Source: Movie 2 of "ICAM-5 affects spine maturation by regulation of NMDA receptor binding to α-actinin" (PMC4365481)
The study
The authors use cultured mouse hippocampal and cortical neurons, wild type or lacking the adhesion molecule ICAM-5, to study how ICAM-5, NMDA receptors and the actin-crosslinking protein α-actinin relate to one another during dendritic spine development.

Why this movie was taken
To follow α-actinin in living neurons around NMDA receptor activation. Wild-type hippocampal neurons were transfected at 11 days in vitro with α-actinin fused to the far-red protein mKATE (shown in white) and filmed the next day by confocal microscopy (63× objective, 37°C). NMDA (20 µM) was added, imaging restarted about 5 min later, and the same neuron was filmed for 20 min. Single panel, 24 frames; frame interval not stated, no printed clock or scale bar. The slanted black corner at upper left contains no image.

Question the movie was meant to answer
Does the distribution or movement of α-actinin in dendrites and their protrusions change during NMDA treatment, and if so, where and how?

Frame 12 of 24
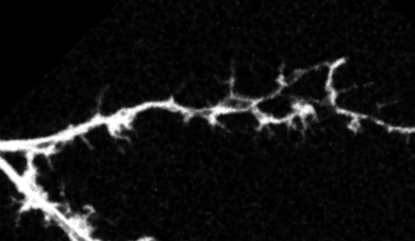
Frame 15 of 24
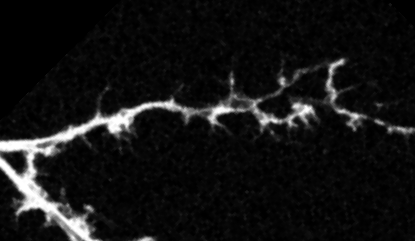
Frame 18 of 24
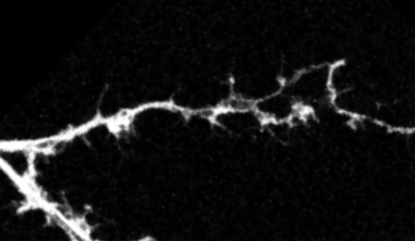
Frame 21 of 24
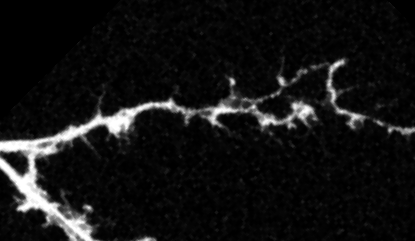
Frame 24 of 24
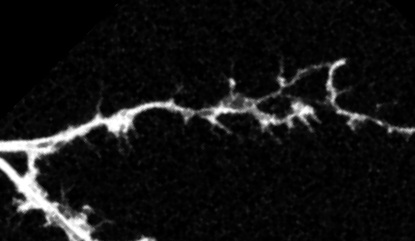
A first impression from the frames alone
A repeatedly extending filopodium gains a lasting α-actinin bulb on a faint stalk. Seen: the filopodium extends and loses a thin tip several times up to frame 12. Signal then gathers in its outer half from about frame 15, and a compact bulb persists from about frame 18 to the end, with a faint thread beyond it. The stalk does not dim as the bulb brightens, so the bulb gains crosslinker or volume. Known: α-actinin-2 supports maturation of headless protrusions into spines. Inference: this could be an early filopodium-to-spine conversion during NMDA, with α-actinin accumulating distally while a filopodial thread remains. A folded or swollen tip is not excluded.

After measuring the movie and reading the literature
Filopodium gains an α-actinin knob; paper shows it
One thin protrusion on a nerve-cell branch really does build up a lasting bright knob of the actin-linking protein α-actinin, but this same protrusion is the enlarged example in the paper's own figure, and the outward shift had already begun before the drug was added.

What could not be tested comes first. There is no cell fill, synaptic marker, vehicle control or FRAP, so concentration, spine identity, NMDA causation and retention are all untested. The claim rests on one filopodium in one neuron.

Young hippocampal neurons carry many restless filopodia, some of which become spines. The first reader noticed one that stops merely cycling its tip and acquires a lasting bright α-actinin knob. The knob is real. Distal signal is steady in frames 1-12, climbs from about frames 14-16 and is about 1.6-fold higher in frames 18-24; bulb/stalk goes from 1.21 to 2.36, and a second measurement agrees. Drift is at most 0.7 px, the knob is unsaturated and whole-field signal does not rise. Signal beyond the knob remains detectable in 11 of the last 12 frames.

Several measurements narrow the reading. A thickening is present at that site from frame 1. The stalk dims in frames 19-20 and then recovers, so 'the stalk does not dim' is only partly right; bulb plus stalk still gains about a quarter. The knob is near the resolution limit, so swelling is not separable from crosslinker enrichment. Only 1 of 6 traced filopodia in this neuron forms such a knob.

The shift also starts before the drug. In Movie 1 the same filopodium has no knob, yet bulb/stalk climbs from 0.37 to 1.01 (distal rho 0.92). After NMDA the knob brightens in place. NMDA might have consolidated a shift already under way, but one filopodium cannot show this. In the KO neuron 0 of 2 measured filopodia gain a distal knob, though a field-wide screen found similar numbers of local gains in all four movies.

Published work makes a spine-maturation role plausible: α-actinin-2 knockdown leaves headless protrusions, although overexpression also makes protrusions more filopodia-like. Conversion here remains inference.

The source paper already has this finding. Fig. 7A frames this very filopodium and prints it frame by frame, knob included. The text describes α-actinin moving to filopodial tips and clustering, and suggests thin-spine formation. Fig. 7C,D count clusters across 14 WT and 11 KO neurons; Figs 6, 8 and S1 give fixed-cell support.

Verdict: a correct observation and a reasonable, only partly testable interpretation that is the paper's own showcase example. Nothing new remains except the unremarked pre-NMDA trend.

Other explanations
1. Local swelling with unchanged α-actinin concentration: not excluded; no fill, width near resolution. About 35% as main contributor.
2. Spontaneous filopodial remodelling already in progress before NMDA: for, bulb/stalk 0.37 -> 1.01 and distal rho 0.92 in Movie 1; against, the compact bright bulb only emerges from frames 15-16 after NMDA. About 45%; it concerns the cause and is compatible with real accumulation.
3. Folding, bending toward the optical axis, or a node where a side thread joins: a side thread does meet the filopodium at bulb height; against, persistence and net signal gain. About 10-15%. No z data.
4. Focus, bleaching, rescaling or drift: drift at most 0.7 px, whole-field signal not rising, neighbouring stalk and tip not brightening. A focus change confined to the bulb cannot be tested. Under 5%.
5. NMDA toxicity beading: no beading of the parent dendrite seen in the frames (22 images); not measured. About 5%.

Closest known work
Nearest: PMC4365481 (source; Results and Methods passages and figures opened): same filopodium, same event, same interpretation. Left as new: nothing in the finding itself; only the unremarked pre-NMDA trend.
PMC4090192 (passages opened): α-actinin-2 knockdown gives headless filopodia-like protrusions lacking a PSD and no structural response to chemical NMDA-receptor stimulation. Same pathway, but loss of function; it also reports that overexpressing α-actinin-2 gives longer, more filopodia-like protrusions, which speaks against equating more α-actinin with maturation.
PMC10484527 (abstract passage opened): CaMKII-α-actinin-2 association rises within 2 min of NMDA receptor stimulation and supports mushroom spines; related mechanism.
PMC3899004 (search abstract only): drebrin-bound actin leaves and re-enters spines after chemical LTP; different protein.

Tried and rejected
Drift, saturation, bleaching and global display change as causes: rejected. Field-wide gain screen: finds this bulb (gain 49 at 231,81) but is dominated by protrusion movement and gives similar counts in all four movies, so it neither supports nor excludes NMDA specificity. Tracing of six WT filopodia: one other (x≈177) also has a large distal/proximal rise (0.20 -> 1.33), but its proximal signal falls 3305 -> 1330 on a fixed line, consistent with the protrusion moving, and no bulb is seen; x≈346 and x≈88 rise modestly (0.35 -> 0.57 and 0.35 -> 0.50); x≈104 and x≈282 do not rise distally, and x≈282 brightens at its base instead. First Movie 1/2 script failed on array size, redone. Width to separate volume from concentration: too near resolution.

